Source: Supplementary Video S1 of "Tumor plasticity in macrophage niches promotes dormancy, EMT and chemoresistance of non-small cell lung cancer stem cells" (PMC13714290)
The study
The authors grow spheroids enriched in cancer stem cells from surgically removed human non-small cell lung cancers and culture them with macrophages derived from the human THP-1 monocyte line (differentiated with PMA). They compare direct co-culture with cultures in which a porous membrane separates the two cell types.

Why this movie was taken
It is part of the basic description of the direct co-culture. Adherent macrophages and lung adenocarcinoma spheroid cells (4 × 10⁵ of each, 1:1) share a well; no drug is mentioned. Tumour cells express GFP (green); macrophages carry the membrane dye PKH26 (orange). Fluorescence is overlaid on a transmitted-light image (phase contrast according to the paper). Single panel, 20× objective, one image every 3 min for 8,055 min (about 134 h) according to the methods, which also mention a 125 h video for the analysis. The file's 2,685 frames match the 3 min interval. No clock or scale bar is visible in the frames supplied.

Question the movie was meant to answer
How do tumour cells and macrophages behave and contact each other over time, and does the shape or viability of the tumour cells change?

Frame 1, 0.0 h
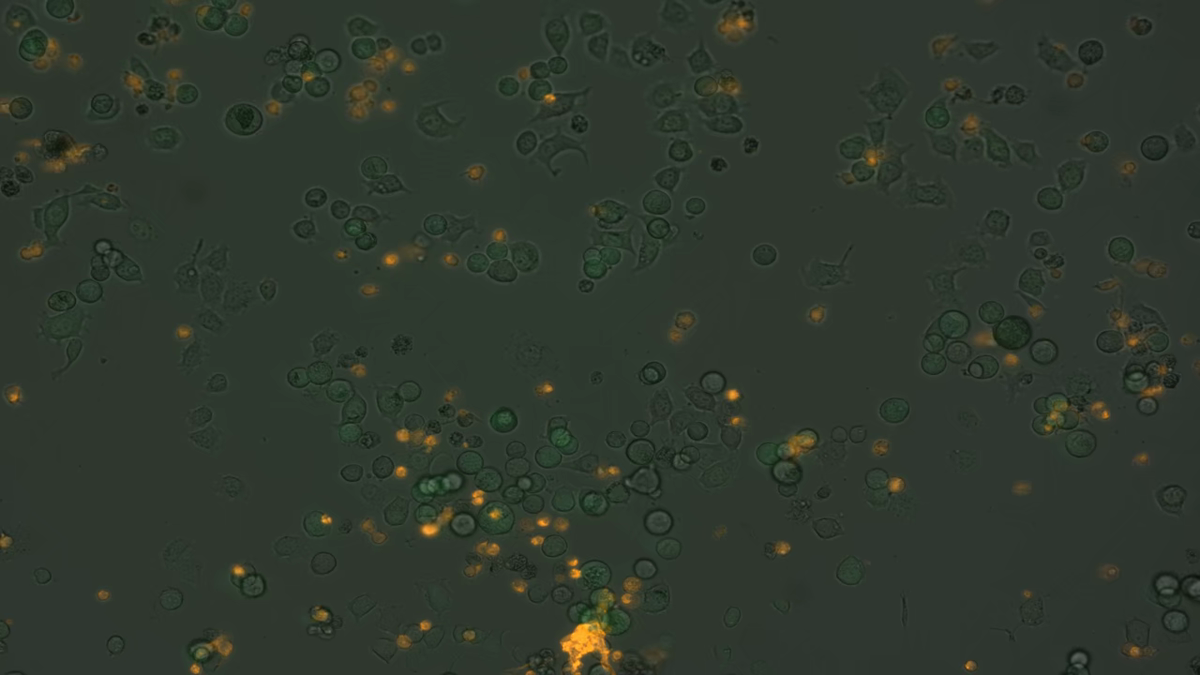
This co-culture puts two partners of a lung tumour in one well. The GFP-expressing adenocarcinoma cells come from stem-cell-enriched spheroids, which are normally grown in suspension. The macrophages are THP-1 monocytes that PMA has pushed out of division into an adherent, phagocytic state, with PKH26 in their membranes. Macrophages can engulf dying or living tumour cells, but in many tumours they instead release factors that support survival, motility and invasion. Direct contact adds receptor signalling and membrane exchange to those soluble cues, and the movie asks how the contacts develop and whether tumour cells change shape or die.

At the start the tumour cells are mostly round, single or in small clusters, as expected of spheroid cells that have barely attached. GFP varies widely between them. Other cells, many with little GFP, are already spread and angular with short protrusions; their identity is uncertain, since weak label does not exclude either type. PKH26 marks small compact bodies, many touching tumour cells, so the partners are already close, although overlap alone cannot separate contact from engulfment or dye transfer. The intensely labelled mass at the lower edge is probably aggregated macrophages or dye-rich debris. Scattered shrunken, granular cells are probably dying, so some death predates the recording.

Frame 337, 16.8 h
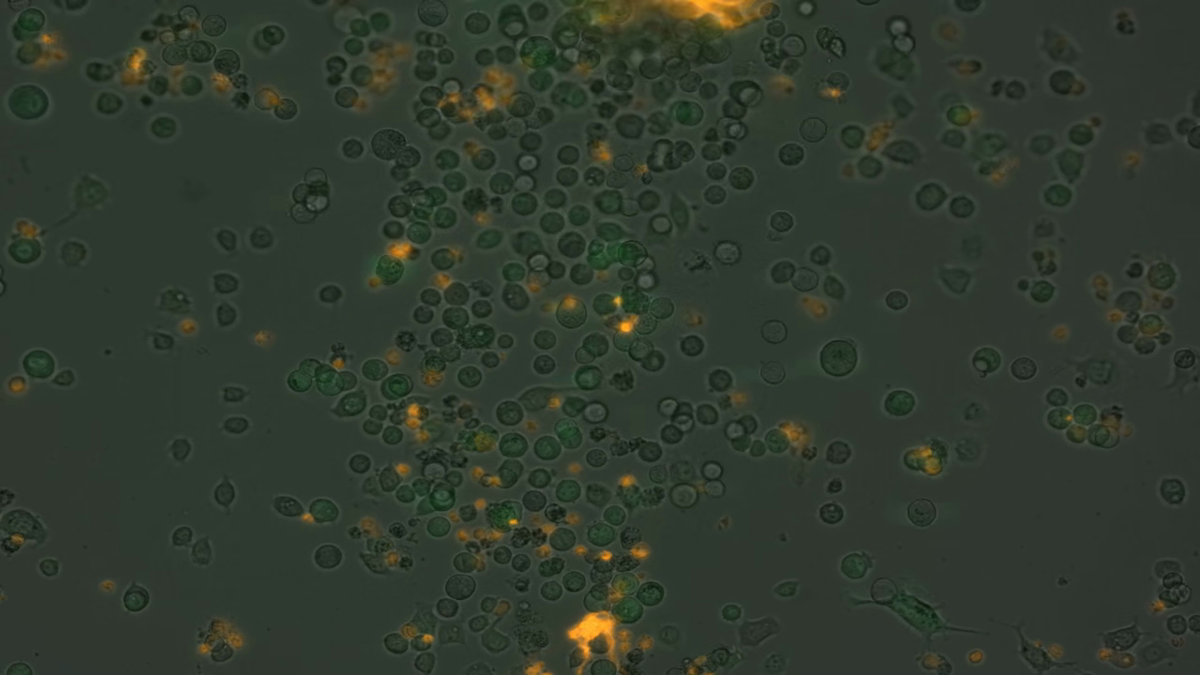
The centre of the field fills mainly because suspended cells drift in and settle, probably carried by convection or medium movement. Loose clusters appear from about 3 h, and by 8 to 11 h round cells form a broad band, much faster than lung cancer cells could divide. At 8.0 h a clump of GFP-positive round cells joined to PKH26-rich material shows briefly at the upper left edge, and at 16.8 h a PKH26-rich mass touches the top edge, so such aggregates form elsewhere. The crowding says little about growth or attraction to macrophages.

Most cells in the band stay round and separate, so adhesion is weak, and several early angular cells now look compact. One GFP-positive cell does the opposite: it crawls into view across the lower right edge behind a long process seen from 5 h, and by 10 to 12 h lies flat with several processes, so some tumour cells can spread and migrate.

Just above the lower-edge mass, a large GFP-positive cell keeps a PKH26 spot over it for about 12 h, then turns irregular and granular by 13 to 14 h. It is probably dying, but one case cannot show that macrophage contact was the cause.

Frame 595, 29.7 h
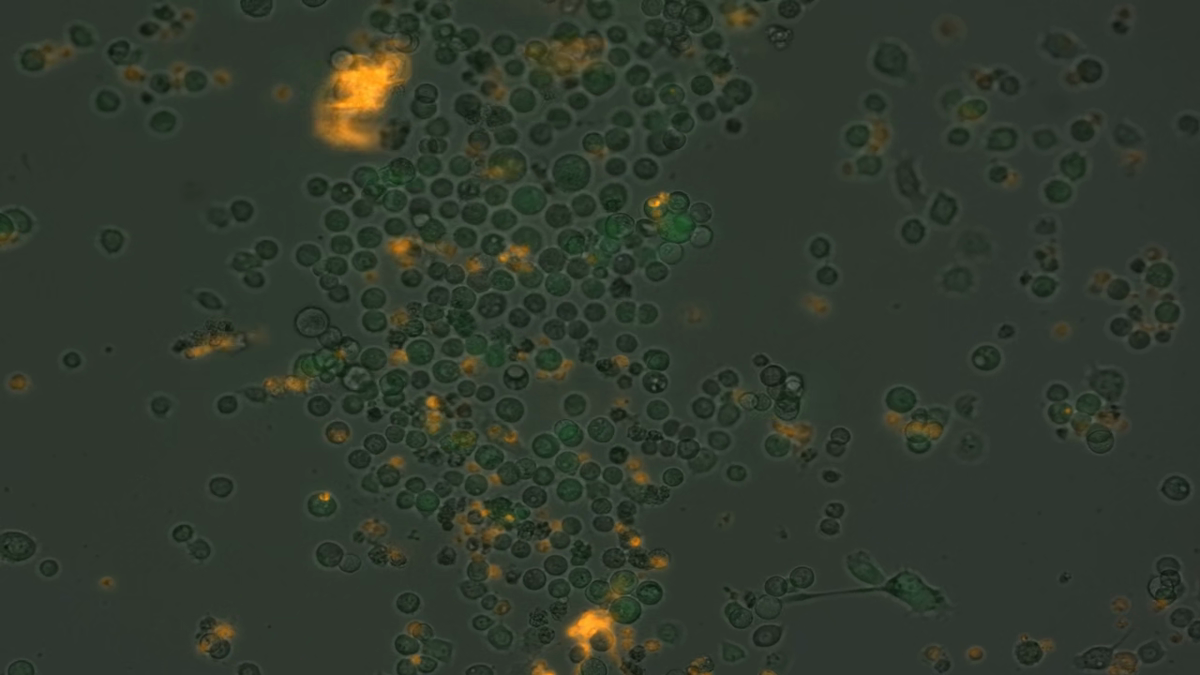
A large mixed aggregate crosses the top of the co-culture at about 21.8 to 22.0 h and leaves many of its cells behind. A PKH26-rich arc joined to a heap of round, GFP-positive cells moves from the upper left over the band and is gone by 22.3 h. Raised round cells now lie where it passed, and they settle into a nearly continuous sheet. The left part of the band fills from about two thirds to over nine tenths covered within an hour, so delivery, not division, thickens it. Smaller PKH26-rich masses drift through after 27 h.

Some bodies resist. One PKH26 body at the band's left stays put for 13 h; the GFP-positive cell that settled beside it at 15 h is lost between 21 and 22.5 h, around the passage, so flow probably broke that contact. The body is probably an attached macrophage. Engulfment is not resolved.

The spread GFP-positive cell at the lower right shortens its processes, then by 25 h extends a long one to nearby round cells and keeps it. A round GFP-positive neighbour elongates against it by 29.7 h. A weakly labelled spread cell close by rounds up by 23 h and turns granular, probably dying, but no wave of death follows.

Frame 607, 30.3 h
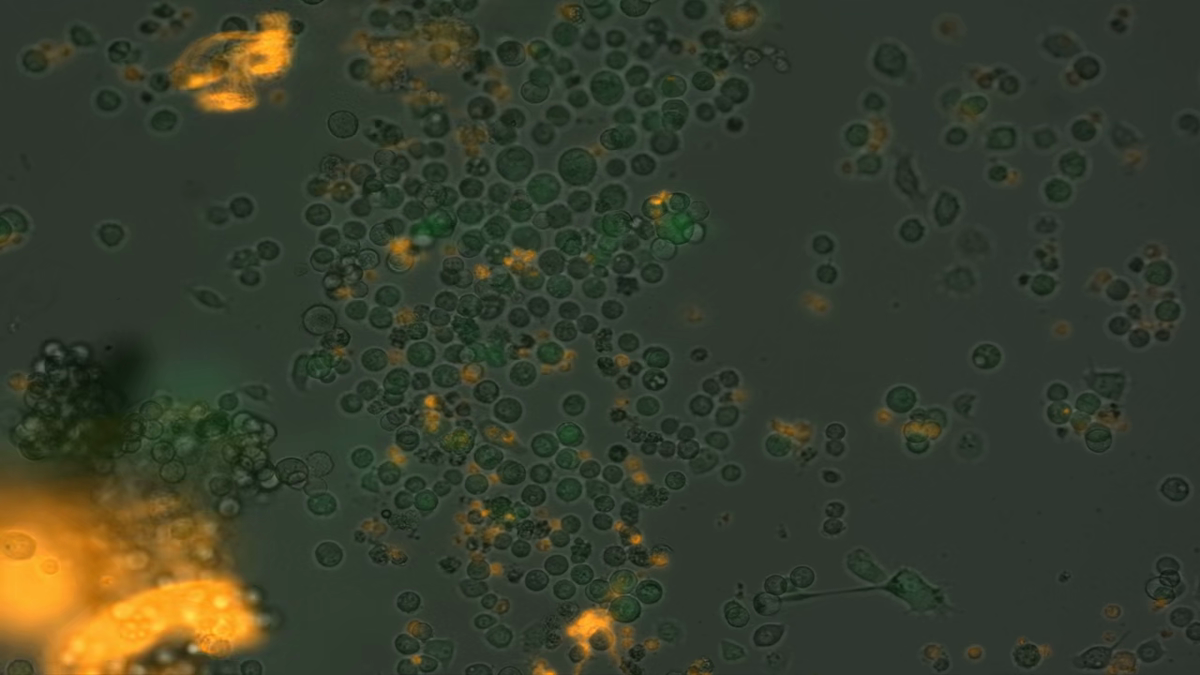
Tumour cells and PKH26-labelled material have built another large, thick aggregate outside the view, and within about 15 minutes it is carried in at the lower left. Its leading cells advance roughly six cell diameters between 30.0 and 30.3 h, far too fast for crawling. It probably contains both partners: a PKH26-rich mass is joined to heaped round cells, with some GFP among them, like the clump that crossed at 22 h. The pieces travel together, so they cohere better than they grip the dish, as expected of spheroid-type cells. Whether living macrophages or dye-rich debris form the PKH26 part is unresolved.

Some single cells in its path stay in place beneath or beside it, so they are attached despite their round shape. Contacts elsewhere are weaker: one GFP-positive round cell keeps its position but loses its PKH26 spot by 30.0 h, as the aggregate's front arrives, so that spot was probably on its surface, not engulfed. The upper PKH26 mass also shifts, while the spread cell at the lower right is unchanged. No new death is evident.

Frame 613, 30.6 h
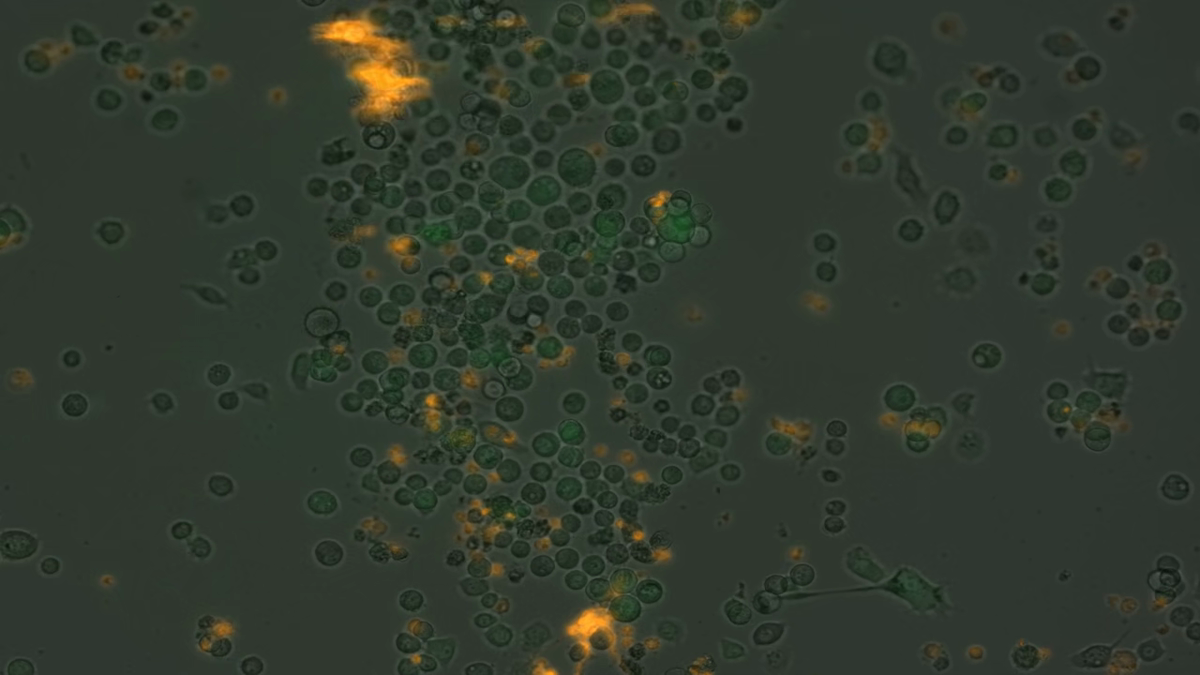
The large mixed aggregate was never anchored: it is gone by 30.5 h, within one image step. It leaves almost no debris here, and macrophages could not clear that many cells in minutes, so it was probably carried away whole, although its exit is not captured. Cell-cell cohesion, perhaps with sticky dead material, evidently outweighs its grip on the dish.

The cells it covered act as an adhesion test. A large oval cell and its small neighbour, already visible through the PKH26-rich part, remain in place, as do the spindle-shaped cell and the GFP-positive round cell at its edge. Round shape therefore does not mean unattached, and the passage caused no obvious death.

The upper PKH26-rich mass slides onto the top of the band and changes outline, while cells it uncovers, some with small PKH26 spots, stay behind. It too is probably drifting rather than crawling. The spread GFP-positive cell keeps its long process.

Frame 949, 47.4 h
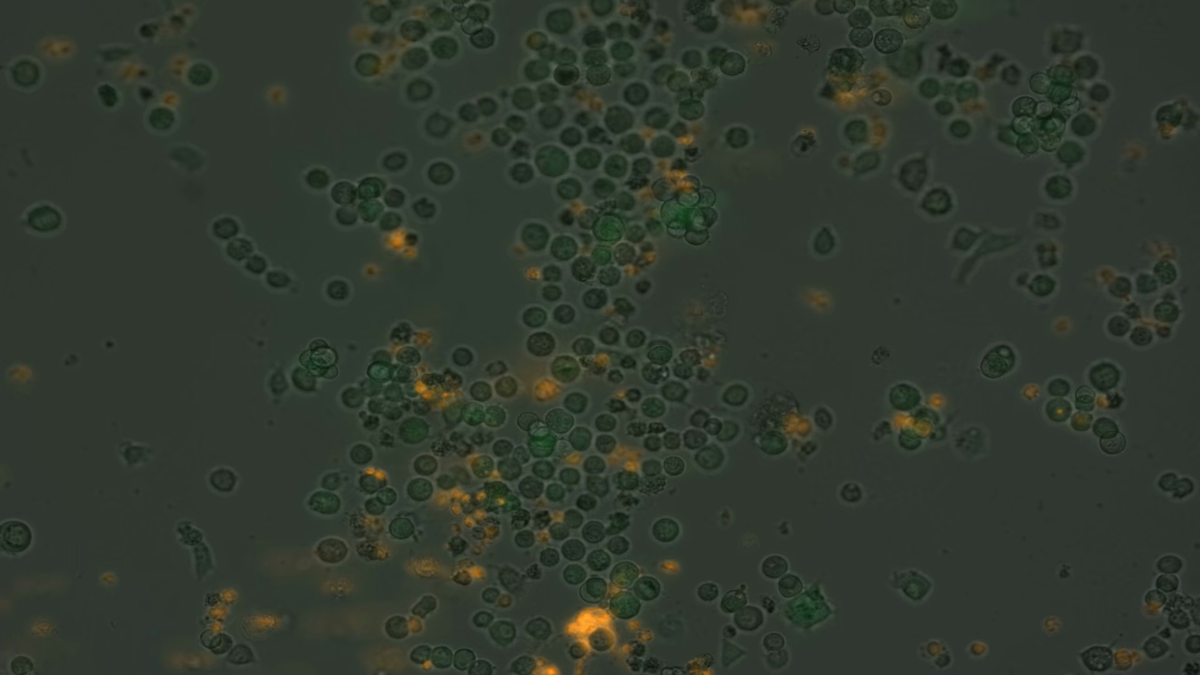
The central sheet is coming apart because most of its cells were never firmly attached. PKH26-rich material drifts over its left side around 36 to 39 h, and another stream crosses its right by about 42 h. The left-centre thins, and a gap opens mainly after 44.6 h. Little debris remains there, so washing away or drifting explains the loss better than killing or engulfment.

Stable contacts survive this flow. The PKH26 body on the band's left holds its position and now stands in cleared space, strengthening the case for an attached macrophage. To the right, GFP-positive round cells still flank a PKH26 spot after 17 h, so lasting proximity need not destroy tumour cells. Granular clumps nearby suggest some local death, but its cause is unresolved.

The spread GFP-positive cell draws its long process in from about 35 h and contracts by 40 h, its GFP brightening as the cell thickens. It slips along its own tail toward the round cells it had reached and keeps a thin fibre to them until 42 h, as a migrating cell does. The second GFP-positive cell beside it is the neighbour that had elongated against it, now left behind, so no division occurred. A forked, spread cell appears farther up on the right, its identity uncertain.

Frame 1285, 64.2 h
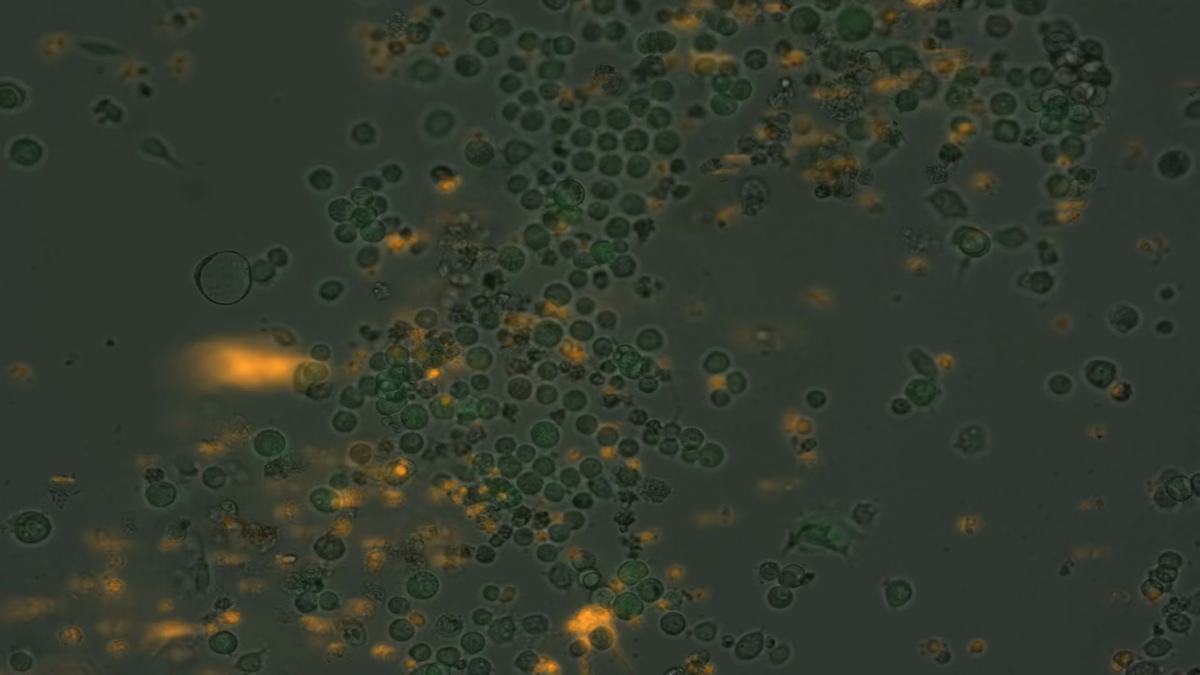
The spread GFP-positive cell at the lower right begins to migrate. It rounds up with brighter GFP by 53 to 56 h, flattens again by 57.5 h behind a broad front, passes a group of round cells and by 64 h has moved about 2.5 cell diameters upward. Adhesion turnover explains the rounding; mitosis is possible, but no daughter pair appears. On the left, one cell in a chain becomes a spindle around 53 to 56 h and is compact again by 59 h. Such reversible elongation is not yet a stable mesenchymal-like change.

The loose population is replaced. Around 51 to 52.5 h dozens of PKH26 fragments, round cells and granular, probably dead cells stream over the upper left, while PKH26-rich and GFP-rich clumps show at the upper edge. The breach in the sheet partly closes, so its breakup at 47 h was not lasting and the repair is mostly delivery. Since some of the dead cells drifted in, local killing cannot be measured.

On the right, GFP-positive cells flanking PKH26 material lose most of it by about 60 h yet stay intact, so this contact was temporary and not evidently lethal. The PKH26 bodies at the band's left and lower edge persist.

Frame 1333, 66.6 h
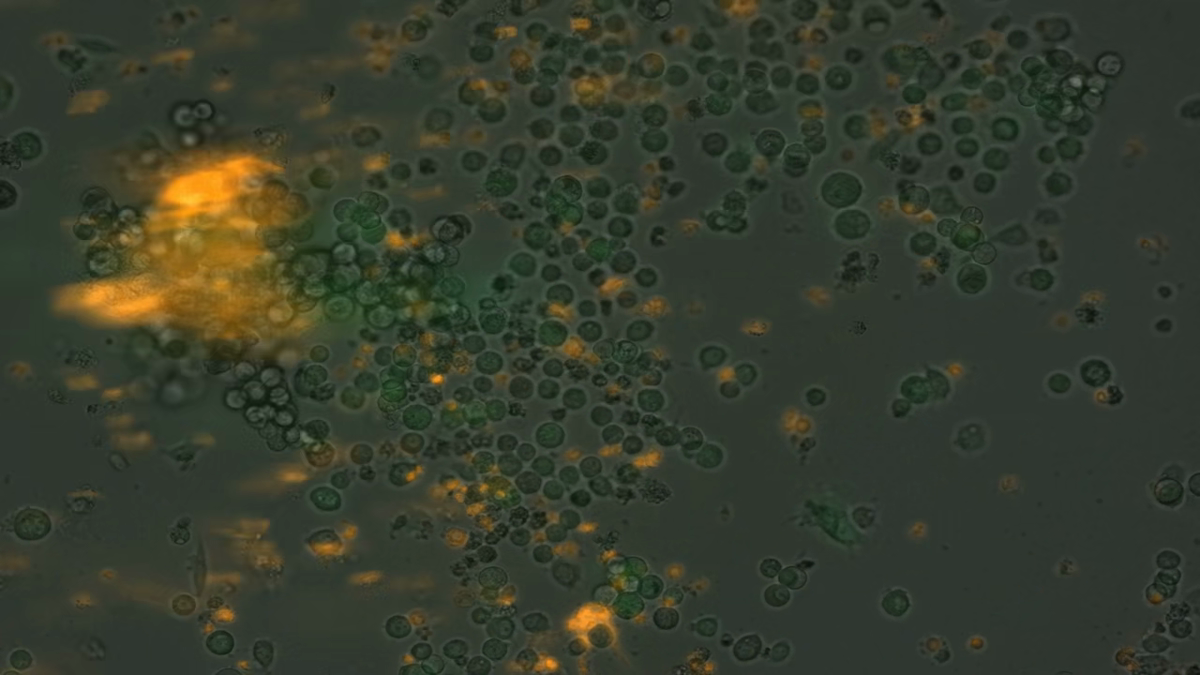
Another large mixed aggregate drifts through the co-culture. Its PKH26-rich part appears at the upper left edge at 66.2 h and by 66.6 h lies over the left side, much too fast for growth or crawling. Dozens of round cells are heaped around the dye-rich core, with diffuse GFP beside it, probably from tumour cells above focus. As at 22 and 30 h, the cells cohere better than they grip the dish, though whether living macrophages or dead, dye-rich material binds them remains unclear.

PKH26 material over the lower left leaves by 65.0 h, then other streams cross the right side. Much granular debris at the upper right also disappears, so drift rather than macrophage clearance best explains these losses.

Anchored cells resist: the small PKH26 body at the band's left, the nearby rosette of round cells and the lower-left spindle keep their places, and a small angular cell survives at the aggregate's lower margin. The spread GFP-positive cell at the lower right narrows only slightly. No new death is evident.

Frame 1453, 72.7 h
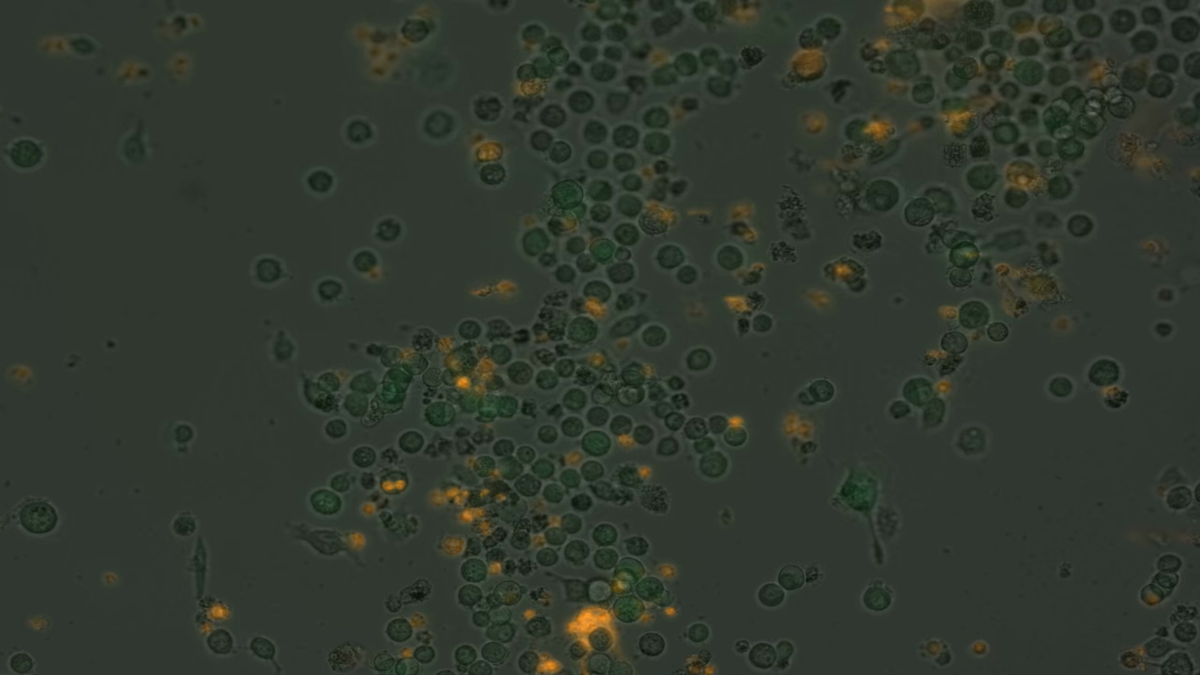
The large aggregate was never anchored: it is gone by 66.8 h, but loose PKH26 fragments and round cells trail over the band for about half an hour. The flow then strips contacts that had looked stable. The rosette of round cells at the band's left lets go as a unit by 67.5 h. The PKH26 body beside it, fixed for more than 55 h, turns at 68.0 h, slides off joined to a dark granular body and is gone by 68.8 h. Its few round neighbours do not move, so this is detachment rather than crawling. Whether it was a living macrophage that lost its grip or dead material is open.

Other anchored cells remodel. The small angular cell that survived beneath the aggregate rounds up by about 69.7 h, whereas a cell lower on the left spreads beside a PKH26 spot it already touched. The spread GFP-positive cell keeps crawling upward and from about 69 h draws out a long trailing tail past a weakly labelled neighbour.

Nearby, paired PKH26 spots come to lie within one round outline from about 70 h, suggesting internal dye, though engulfment is unproven. Round cells, PKH26 masses and granular, probably dead clumps gather at the upper right.

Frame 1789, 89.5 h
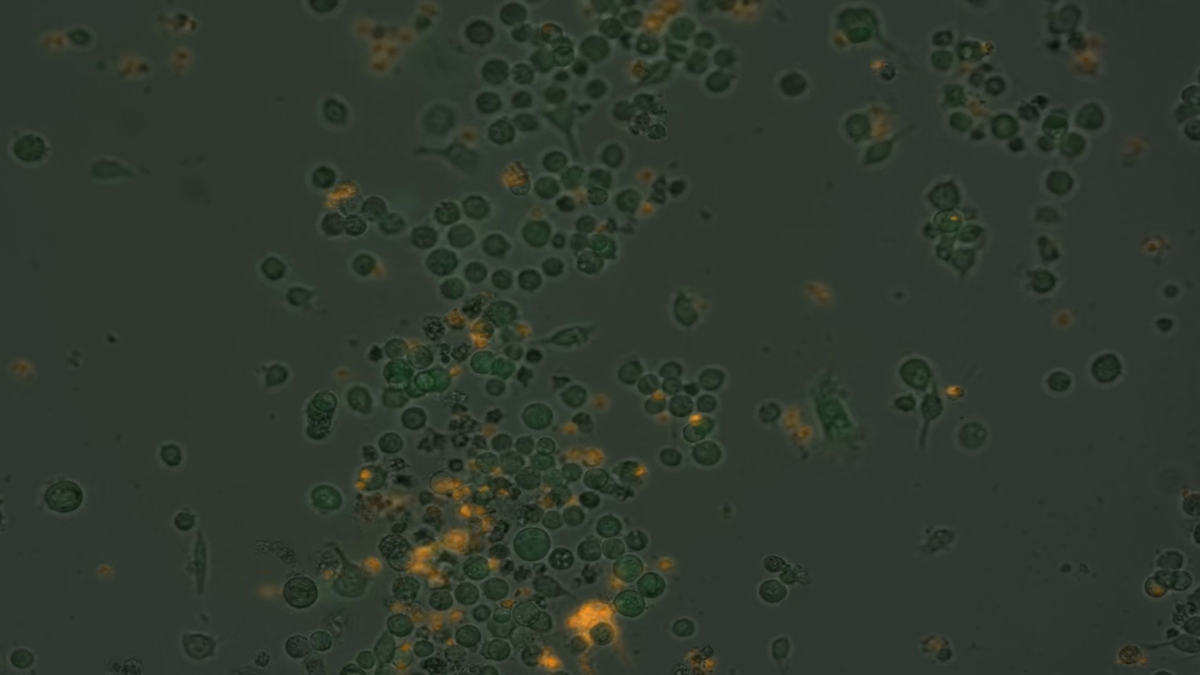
Attached cells become more active while the loose population thins. The spread GFP-positive cell at the lower right retracts its tail by about 75 h and goes on crawling upward, by about three cell widths to 82 h, past nearly stationary PKH26 material. It meets a neighbouring pair at about 80 to 85 h, then turns back from them and flattens into an elongated shape beside the PKH26 material, its fringed margin suggesting retraction fibres. That contact was brief and left no obvious damage.

Other cells also spread. In the centre, a weakly labelled cell becomes triangular by 82 h, is forked at 86.7 h and a spindle by 89.5 h. The shape change is now more common, but its reversibility and cell identity remain open.

The paired PKH26 spots stay with one round outline for 17 h, but after 83.5 h they shift from its middle to its edge, so they may sit on the surface rather than inside. Right of the band, intact GFP-positive cells keep their PKH26 spot just as long. At 77.5 h a PKH26-rich clump with GFP and dark granular cells swings briefly over the upper right, then crowds there disperse, so drift still obscures any local killing.

